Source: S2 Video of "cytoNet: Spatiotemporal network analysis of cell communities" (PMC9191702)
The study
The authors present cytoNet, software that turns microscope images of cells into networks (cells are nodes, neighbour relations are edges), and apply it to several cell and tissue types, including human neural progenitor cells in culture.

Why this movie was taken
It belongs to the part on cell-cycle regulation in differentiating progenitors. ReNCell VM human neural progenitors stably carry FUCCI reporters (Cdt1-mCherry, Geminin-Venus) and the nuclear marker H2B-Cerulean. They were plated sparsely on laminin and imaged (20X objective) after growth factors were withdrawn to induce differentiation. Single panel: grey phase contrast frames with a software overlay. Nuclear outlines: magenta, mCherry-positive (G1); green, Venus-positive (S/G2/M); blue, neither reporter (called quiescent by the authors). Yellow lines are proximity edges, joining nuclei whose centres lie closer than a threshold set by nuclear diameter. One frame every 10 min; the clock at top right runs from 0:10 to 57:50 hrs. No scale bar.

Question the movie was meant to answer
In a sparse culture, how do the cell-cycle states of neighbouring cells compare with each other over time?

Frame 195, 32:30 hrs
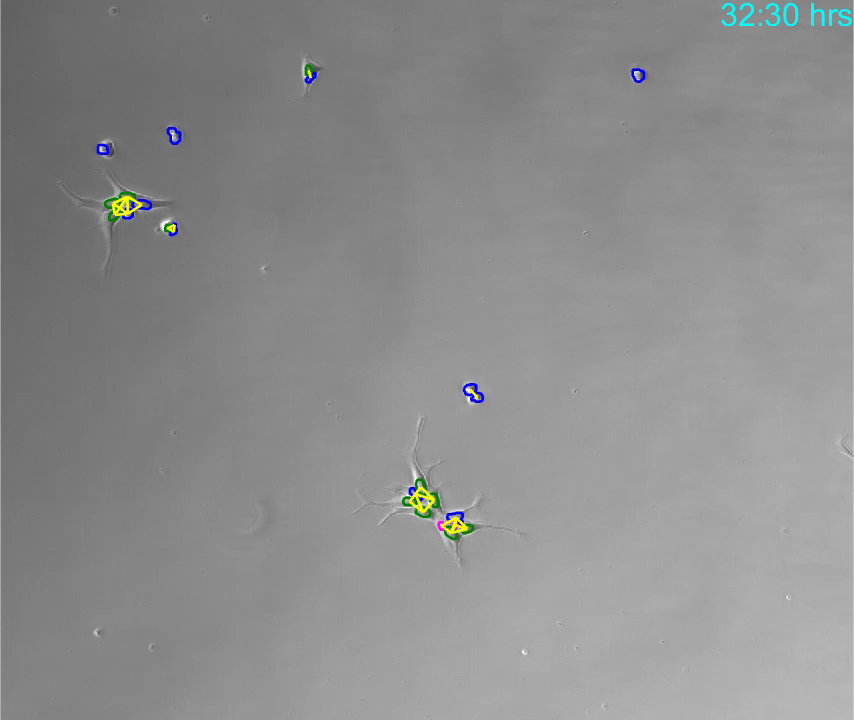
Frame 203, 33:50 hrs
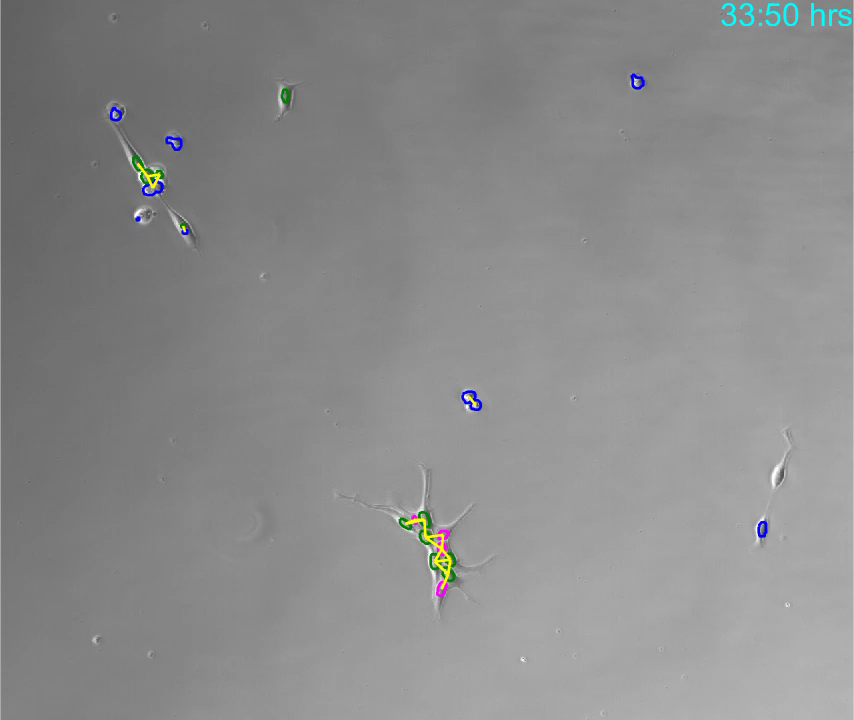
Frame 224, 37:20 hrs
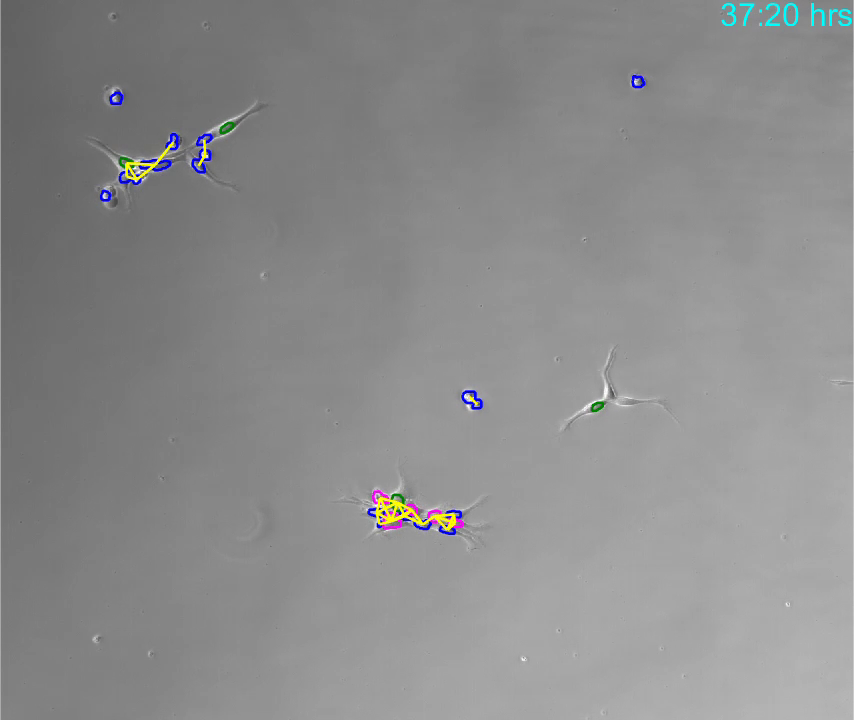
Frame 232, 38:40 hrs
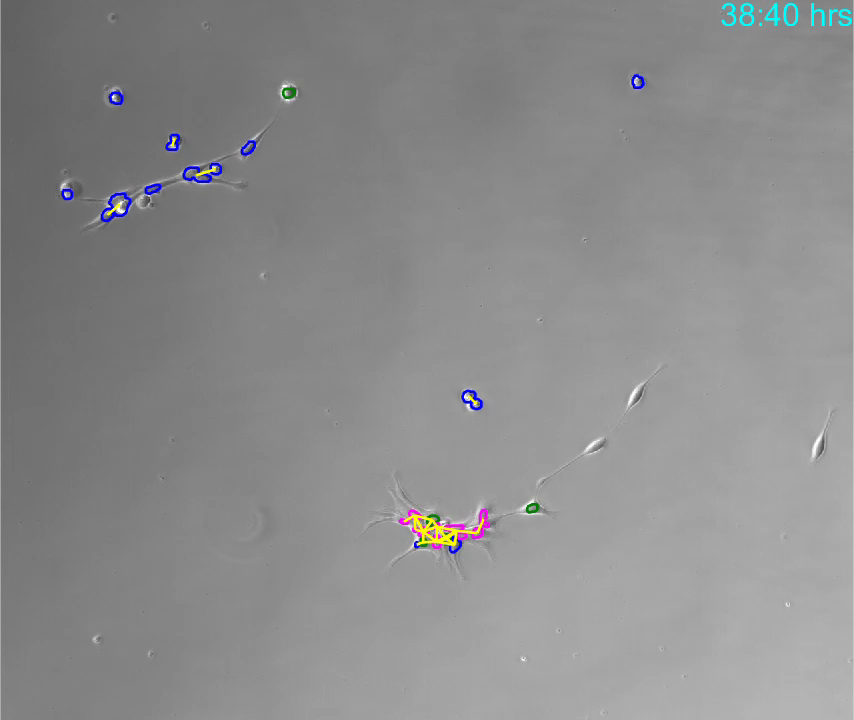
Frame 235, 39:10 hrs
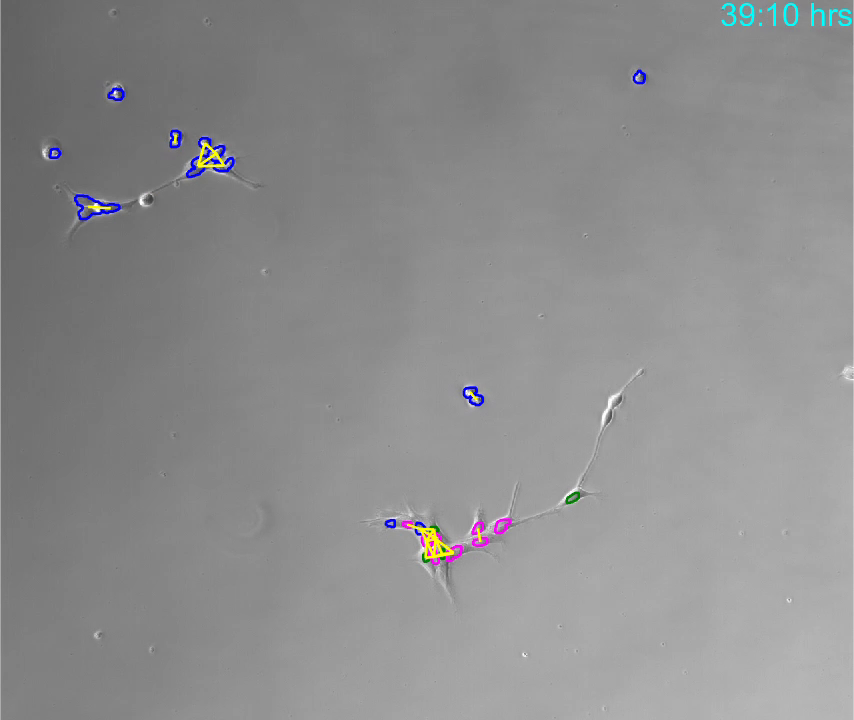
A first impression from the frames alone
Nearly the whole cluster drops Geminin within about one frame interval, tighter than its previous round. Seen: several Geminin-positive nuclei at 33:00-33:50 are almost all dark at 34:40, when the cluster has become a compact ball; the earlier notes found the raw signal gone too. More outlined nuclei are present after respreading. In the previous round the last two cells lost Geminin two hours apart, and in the large cluster exit spread from three to nine hours. Shared birth timing should blur with each generation, so a tighter exit is unexpected. Inference: local coupling at mitotic entry or exit, a shared mechanical trigger, or chance. Rounding and overlapping nuclei could mimic loss.

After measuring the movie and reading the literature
Related cells divided within about an hour
In one small family of cultured human neural progenitors, three or four neighbours lost their dividing-cell marker one after another over about an hour while two others lost it three to five hours later, so the whole round was no tighter than the one before, and shared ancestry is the simplest but untested explanation.

The deciding test could not be completed: none of the three or four bright cells could be traced to its mother, because nuclei overlap and cells die. What follows is firm on timing and inferential on cause.

Geminin-Venus is destroyed when a cell divides, so nuclei going dark together suggests shared division. The first reader saw this near 34 h in the smaller cluster and found it sharper than in the previous round.

The loss is real. In the fluorescence of the same field, Venus falls from 53 units at 33:30 to 36 at 34:00, 16 at 34:10 and below detection at 34:40. It stays absent when the cells respread, while other cells remain bright. Rounding comes before it, and more outlined nuclei follow.

It is less sharp than described. The frames compared were five intervals apart. At full rate most signal goes by 34:10, and a last rounded cell goes dark between 34:30 and 34:40: three or four cells over about an hour. Nor is it the whole family. Of about six living members, one loses Venus at 37:40-38:00 and one at 39:00-39:10.

The round is not tighter as a whole. Round 2 had losses at 19:00-19:20 (two cells), 21:20 and 23:50, about 4.8 h in all; round 3 spans about 5.5 h. The reader set the stragglers of round 2 against the leaders of round 3.

Shared lineage fits best, at about 70%. A simulation without coupling gives a total spread of 5.0-6.4 h, as observed. But it puts the first four losses within 1.2 h in only 5-18% of runs, and the first three in 23-68%. The close group is common only if all four came from the two cells that divided together (33-74% at a cycle SD of 0.75-1 h, 6-24% at 1.5-2 h), and that was not shown. The parameters are assumed; sister and cousin correlations are published for other cells. Cycle length is also not constant: about 12.9 h before round 2, and 14.8-16.6 h after it.

A weak local influence is therefore not excluded, but one event cannot support it. A mechanical trigger from balling up is unlikely, since most Venus is gone before the ball forms.

The source paper already says that sparse groups move "in unison" and credits clonal lineage; its plot is a culture-level score. No independent sparse movie exists, and the dense ones cannot be tracked. What is left as new is the timing of one event, of low interest.

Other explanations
1. Local coupling at mitotic entry or exit (about 0.1). For: the bright cells touch, and the first-four spread is in the lower 5-18% of the unconditioned simulation. Against: losses are stepwise; the whole round is not tighter; n = 1. The late detached cell does not decide it, since it was outlined blue while still attached at 30:00-30:30, so it was already behind.
2. Shared mechanical trigger from balling up (about 0.04). For: compact ball at 34:30-34:50. Against: most Venus is gone by 34:10, when cells are still elongated; compaction may result from rounding.
3. Overlap, focus or display scaling mimicking loss (about 0.05). Against: Venus stays absent after respreading at 35:10-35:50, while the lone cell and the large cluster keep signal. It does blur cell counts.
4. Chance timing, without any lineage contribution (about 0.11). For: one event, picked after the fact. Against: the earlier rounds in this cluster also show grouped losses.

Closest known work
Nearest: PMC9191702 (passages, Fig 2 and S3 Fig opened). Same: this movie, synchrony of neighbours, clonal explanation. Differs: gives only a culture-level score. Left as new: only the timing of one event, which is a detail and not a new phenomenon.
PMC7018508 (passages opened): sister cycle lengths are similar and correlations reach second cousins in neuroblastoma cells and mouse ES cells, explained by inheritance. Same: timing similarity without needing neighbour signals. Differs: other cells, no test of contact.
PMC12271079 (search abstract only): a model of cycle-length correlation through transcriptional memory.
The source's refs 28-29, cited for clonally related ventricular-zone progenitors cycling together, were not opened.

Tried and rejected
First whole-movie background subtraction returned no output; replaced by a faster version on frames 90-240. Parentage by eye, frames 139-190, twice: no bright cell could be traced to its mother. A leaders-only comparison between rounds (20 min against 60-70 min) was dropped as the main argument because group sizes differ and were chosen afterwards. Large-cluster Venus was listed but not resolved into cells. S3 and S4 as independent repeats: too crowded. Searches for contact-driven mitotic synchrony in progenitors gave no direct match.

